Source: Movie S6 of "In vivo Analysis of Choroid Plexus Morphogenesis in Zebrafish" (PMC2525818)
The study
The authors film the fourth-ventricle choroid plexus (the tissue that makes cerebrospinal fluid) and its sheet-like primordium, the tela choroidea, in living zebrafish embryos of the GFP enhancer-trap line Gateways (SqET33-E20), in normal embryos and in mutants of Notch and Hedgehog signalling.

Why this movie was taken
It shows the later period, labelled 48-70 hpf, in a mib (tfi91) mutant carrying Gateways; mib lacks a working E3 ubiquitin ligase needed for Notch signalling. White is GFP, expressed in the choroid plexus and its primordium in the roof of the fourth ventricle, and also in other sites including the roof plate. Single panel, dorsal view, anterior towards the bottom right. The embryo is anaesthetised, in agarose at 28°C. Each frame is a reconstruction of a confocal z-stack, one every 15 min; the printed clock runs from 0 to 1305 min. Two consecutive recordings of the same embryo are joined, so a jump in view is possible. The blue dashed trace was added by the authors to mark the cerebellum. Scale not given.

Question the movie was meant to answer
How do the GFP-positive cells in the hindbrain roof behave and become arranged over this period when Notch signalling is defective?

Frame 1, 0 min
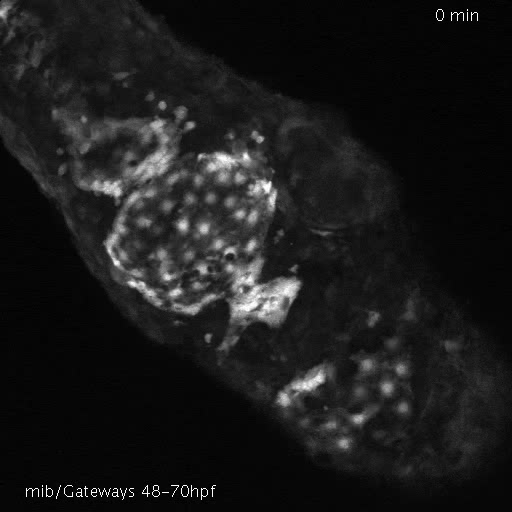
The hindbrain roof is mostly a thin epithelial sheet, the tela choroidea, stretched over the fourth ventricle and attached at its edges to neural tissue. From this sheet comes the choroid plexus, which makes cerebrospinal fluid. In the authors' normal embryo at this stage, GFP-positive cells already form one closely packed group that condenses toward the midline. Mib is an E3 ligase that ubiquitinates Notch ligands so that they can activate receptors on neighbouring cells. Without it, Notch signalling is weak, so this recording tests whether roof cells can still gather and arrange themselves.

At the start, roof cells are present and express GFP, but most are spread out. In the large oval roof field they appear as separate, fairly evenly spaced bright spots, probably the thick, nucleus-containing centres of broad, flat cells. A denser GFP-positive border partly encloses them, probably along the rhombic lip, where progenitors normally feed the flat roof (PMC6395062). A compact, irregular patch joins the field's anterior end; it may be rhombic-lip tissue, roof plate or early plexus. A second GFP-rimmed field lies behind. Further spots and a bar lie well forward, probably in the anterior part of the same roof beside the cerebellum, where the authors' earlier-stage mib recording also shows a separate anterior field. So loss of Mib has not abolished GFP-positive roof identity, but the roof cells lie in separate groups and form no single midline cluster.

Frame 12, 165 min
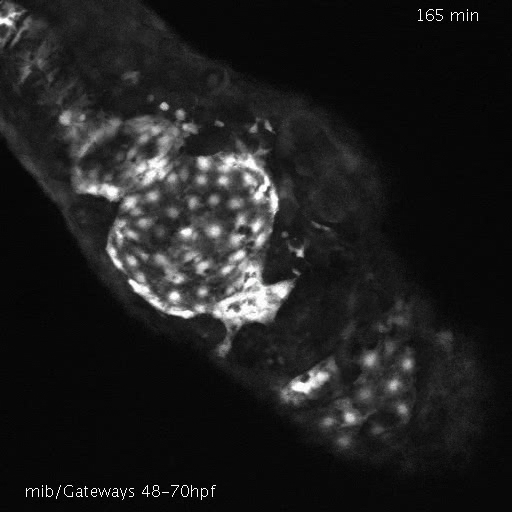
The roof sheet keeps its spread-out arrangement. Many GFP-positive cells hold their positions relative to their neighbours, and a bright central pair moves apart by nearly half its original spacing, so the cells are not converging on the midline. The oval field instead rounds out as its anterior side bulges, as expected if the thin epithelium is stretched by fluid pressure or by shape change in the surrounding brain; the frames cannot separate these. About half of the brightening comes in one step at 30 min while the background darkens, so that part is a display change; the slow rise afterwards probably reflects accumulating GFP.

The main remodelling is where the field meets the anterior patch. The narrow neck shortens and the patch joins the border more broadly, while small GFP-negative gaps appear or shift within it. These could be unlabelled cells or openings between cells. Scattered GFP-positive cells beside the field change shape and position within single 15 min steps, one becoming branched. They are probably migratory microglia outside the sheet, which this line also labels (PMC5770639). Weak Notch signalling therefore has not frozen movement, but the roof cells have not gathered.

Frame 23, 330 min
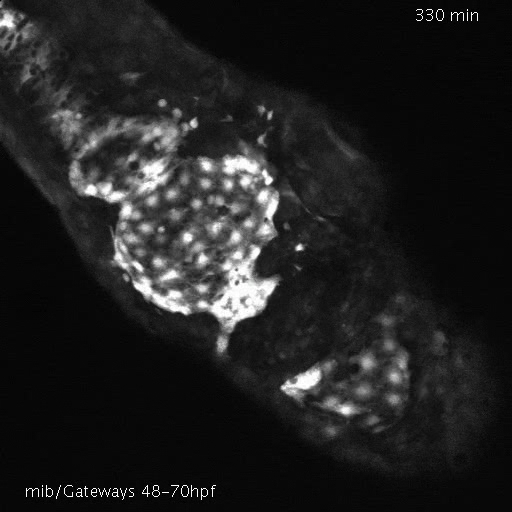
The roof sheet is still not gathering at the midline, but its edge is reorganising. Cells within the oval field stay separate and roughly evenly spaced, and many keep their neighbours, so any narrowing is slight. The formerly smooth border becomes thicker and knobbly. Late in the interval its anterior side indents, partly undoing the bulge noted earlier. Border cells are probably shortening, rounding up or piling together as tension along the edge becomes uneven; a drop in fluid pressure or movement of the adjoining brain could also contribute.

The anterior patch compacts gradually: its outer corner draws in and most of its GFP-negative gaps close or become hidden, consistent with cells packing closer. In the separate anterior roof group, the bar brightens into a dense, pointed wedge without becoming shorter, and some cells beside it draw together into a row. Local condensation therefore continues with defective Notch signalling, while coordinated convergence of the hindbrain sheet is not seen. Beside the field, the branched cell elongates and later becomes compact, supporting its identity as a motile cell outside the epithelium.

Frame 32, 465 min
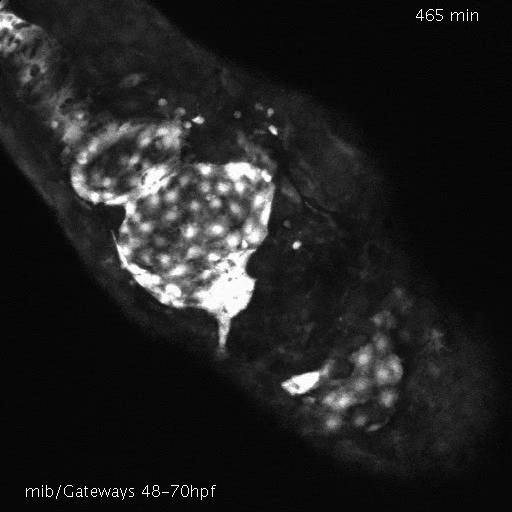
The roof field is now drawing in as a whole, losing about a tenth of its area, while its cells still fail to gather at the midline. Its posterior and anterior edges move inward, yet cells inside remain separate and broadly ordered. This fits modest shrinkage of the sheet, from lower fluid pressure, cell contraction or tissue curving out of view, rather than directed convergence.

The border's knobbliness proves transient: along the side nearest the indentation, cells align into a straighter, continuous edge, as expected if tension along it rises. On the opposite side, bright border cells clump instead, so the edge is not remodelling uniformly.

The anterior patch keeps its pointed outer corner, hooked around the indentation, until about 405 min, then rounds up and retracts toward the field, while its anterior stalk becomes slender. Cohesion and contraction among its cells probably drive this. Local compaction thus persists with defective Notch signalling. In the separate anterior roof group, cells also draw closer together and the group's front edge moves back, so this part of the roof is condensing in parallel.

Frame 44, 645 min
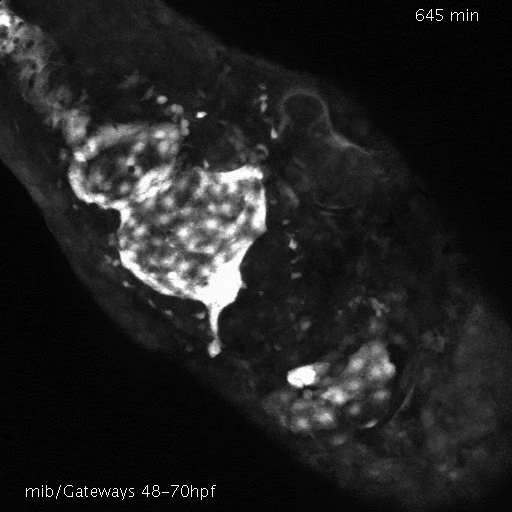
The anterior patch merges further into the roof sheet. Its rounded shoulder flattens and the notch beside it becomes shallower, so by 645 min patch and border form a smooth funnel leading into the stalk. Cohesion and contraction along a continuous edge would produce this, though the brain changing shape beneath could also pull the sheet. On the opposite side, the border strip's free end comes to lie against the field by about 585 min.

Within the field, cells pack closer and some spots near the anterior edge become streaks. From about 555 min a dark band separates an inner row of cells from one border, probably a shallow fold as the sheet shrinks. The cells still form a broad lattice, so contraction with defective Notch signalling does not amount to midline gathering.

Cells of the separate anterior roof group also crowd together, and their wedge rounds up. The stalk's terminal knob, more of the anterior group and many cells beside the field appear abruptly at 615 min with a changed view, so they were probably revealed rather than newly formed.

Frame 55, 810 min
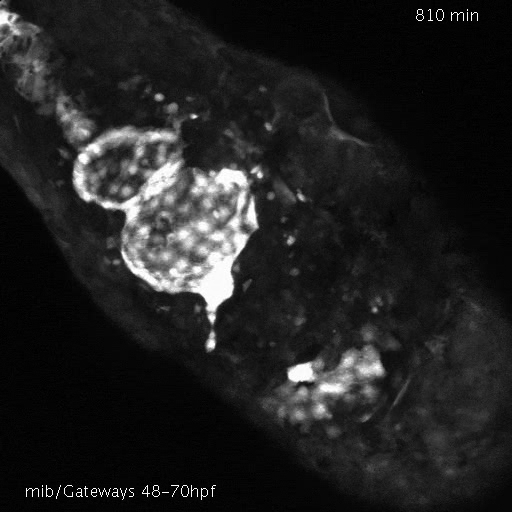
The roof sheet keeps shrinking by drawing in its edges, and its cells still do not gather at the midline. The oval field is slightly smaller and its outline rounder, while the cells inside stay separate and lattice-like, just closer together. The border strip at one corner holds its length until about 720 min, then shortens and rounds into a clump, with small bright cells just beyond its end. Contraction and cohesion among border cells probably drive this, though tissue curving out of view could contribute.

The dark band beside the border persists through the interval and widens beneath a pointed corner, so it is more than a momentary gap: either a fold or a GFP-poor strip. The funnel narrows and its stalk becomes beaded by 810 min, as if stretched thin between clumped cells. The posterior field's diffuse rim sharpens into a smooth, nearly continuous ring, yet a dense strip still separates the two fields. With defective Notch signalling, edges consolidate without a single plexus forming. The separate anterior roof group also compacts further.

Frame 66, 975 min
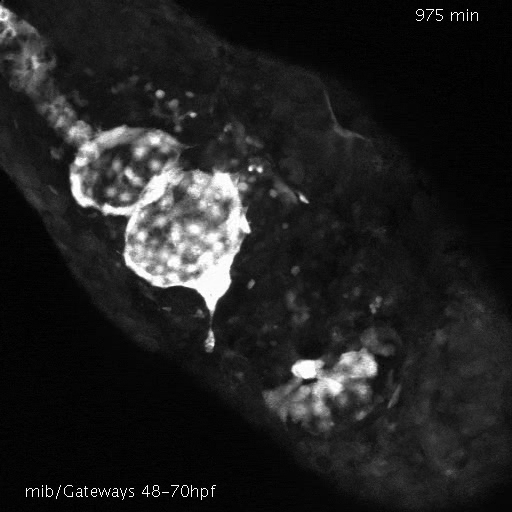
The main roof sheet continues its slow contraction, and its anterior-side border is now sealing up. The dark band along this border narrows gradually and is mostly gone by 975 min, while the pointed corner shrinks to a small peg and the neighbouring corner clump merges into a thick, continuous edge. Border cells probably shorten and pull together, closing or flattening the gap. Inside, cells remain a lattice, packed closer but without a midline cluster.

The funnel tapers into a finer thread as its beading fades, yet its terminal knob stays put while the funnel's tip draws back toward the field. The knob is therefore probably held in place by surrounding tissue as the link to the field thins.

The posterior field does not shrink with its neighbour; its cells stand out as separate spots and part of its rim broadens, perhaps by tilting. The dense strip still divides the fields. In the separate anterior roof group, cells become elongated and fan out from a bright core, so local packing continues there despite defective Notch signalling.

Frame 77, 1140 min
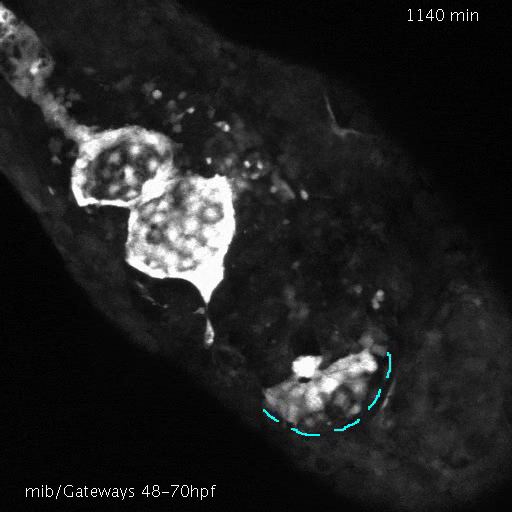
The roof sheet is tightening along its edges, and its cells still do not gather at the midline. The main field narrows as the peg on its anterior-side border is drawn in and disappears by 1140 min, leaving a smooth edge between sharper corners. The posterior field now shrinks a little too: from about 1050 min one border straightens and ends in a pointed corner. Straight edges between fixed-looking corners suggest tension in border cells pulling against anchored points. The strip between the fields shortens into a thick wedge, while the roof-plate-like strand behind becomes a slimmer, smoother cord. Within the main field, several cells now show a bright body inside a dimmer surround and a brighter outline, so single cells can still be told apart; one dim patch remains among them.

The authors' trace, which appears at 1095 min, runs along the front edge of the anterior GFP-positive group, so this group lies just behind the cerebellum rather than in it. This fits the normal embryo, where the plexus ends at the GFP-negative cerebellum. The group is thus probably anterior hindbrain roof, cut off from the fields behind. Its fanned cells merge into a crescent with a straighter posterior edge. With defective Notch signalling, compaction remains local, and the hindbrain roof stays divided.

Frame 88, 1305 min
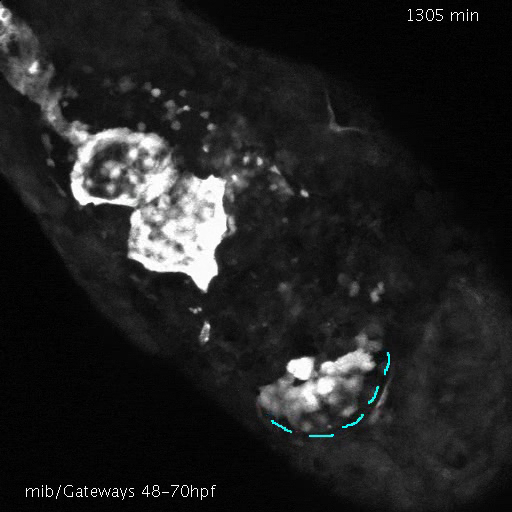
The main roof sheet keeps contracting and has lost its visible link to the anterior knob. The connecting thread is last seen at about 1170 min and a gap is open by 1185 min. The funnel tip then retreats no faster than before and the knob barely moves, so no recoil is seen at 15 min resolution. A late snap of a taut thread is therefore not shown; the thread may have parted slackly, or thinned or dimmed below detection. The GFP-positive fragments in the gap come from a small separate cell that already sat beside the thread; it breaks into bits near the end, perhaps by dying.

From about 1185 min, the border that had absorbed the peg thickens and becomes scalloped, with a small GFP-positive sliver outside it. Inside, the lattice of round spots turns into streaks and irregular patches, probably as the sheet buckles and crowded cells overlap; signal saturation hides individual cells there. The strip between the fields widens into a streaked band, so its earlier shortening did not continue. A few posterior-field cells crowd around a small dark spot that was already there at the start of the interval. Cells of the anterior group, just behind the cerebellum, separate into rounder clumps.

The recording thus ends with two compact but separate roof fields and a third group near the cerebellum: defective Notch signalling leaves local contraction possible, without a single midline plexus.

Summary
The hindbrain roof is an epithelial sheet over the fourth ventricle. In the authors' normal embryo over the same stages, its GFP-positive cells start as one closely packed group and condense into one core; here weak Notch signalling accompanies a different course. At 0 min, roof cells form a spread, evenly spaced lattice within a GFP-positive border, with a second field behind and a separate anterior group near the cerebellum. By 330 min the anterior side has bulged and then indented, and the anterior patch has begun to compact. By 645 min it joins the border as a smooth funnel. The main field shrinks steadily from about 90 min onward, to less than half its peak area by 1305 min, while its edges thicken and its lattice becomes crowded patches. The posterior field gains a sharp rim but keeps its size. The thread to the anterior knob thins and is lost from view at about 1185 min. Contraction of border cells would explain much of this; falling ventricular pressure, tissue curvature or growth of the brain could also contribute. The anterior group condenses in parallel and ends just behind the cerebellum.

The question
The movie answers partly. GFP-positive roof cells persist and stay cohesive, but each group contracts on its own rather than joining one midline cluster. Cells begin as a spaced lattice (0 and 330 min), crowd without losing broad order (645 and 975 min), and end as two adjoining fields plus an anterior group across a wide GFP-negative gap (1305 min). The authors' earlier-stage mib recording already shows anterior and posterior fields parting, so the division probably precedes this movie. The anterior patch merges into the main field, so some consolidation remains possible. The movie cannot show that defective Notch signalling causes this arrangement: it follows one mutant embryo, and the normal embryo is a separate recording. In another reporter line, blocking Notch from 50 hpf widened the plexus while it stayed a monolayer (PMC2528000); here loss is lifelong and the main field shrinks, so the effects may depend on timing or on which cells are labelled. The midline is hard to place in this tilted view, saturated GFP hides late cell boundaries, and joined recordings complicate tracking around 615 min.

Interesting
1. The fields contract unequally: the main field loses about half its area between 330 and 1305 min, while the posterior field changes little. They may differ in tension, attachment or underlying ventricular shape. The difference is clear; its cause is uncertain. Laser cuts in each border, with ventricular dye filling, could separate tension from fluid pressure.

2. The anterior stalk thins to a thread by 975 min and disappears between 1170 and 1185 min. Between 615 and 1305 min the funnel's tip retreats about three times as far as the knob, so the knob is probably held by tissue around it. Neither end jumps when the thread disappears, which gives no evidence of strong late tension, although a fast, small recoil could be missed. A small separate cell beside the thread fragments afterwards. I am confident of the thinning, less of a true break. A membrane marker and early cutting of the thread would test this.

3. Roof cells are evenly spaced at 0 min despite defective Notch signalling. Spacing may arise from epithelial packing, although maternal Mib or related ligases could leave some signalling. Confidence is moderate. Nuclear and membrane labels plus a Notch reporter, compared with siblings and gamma-secretase-inhibited embryos, would test it.

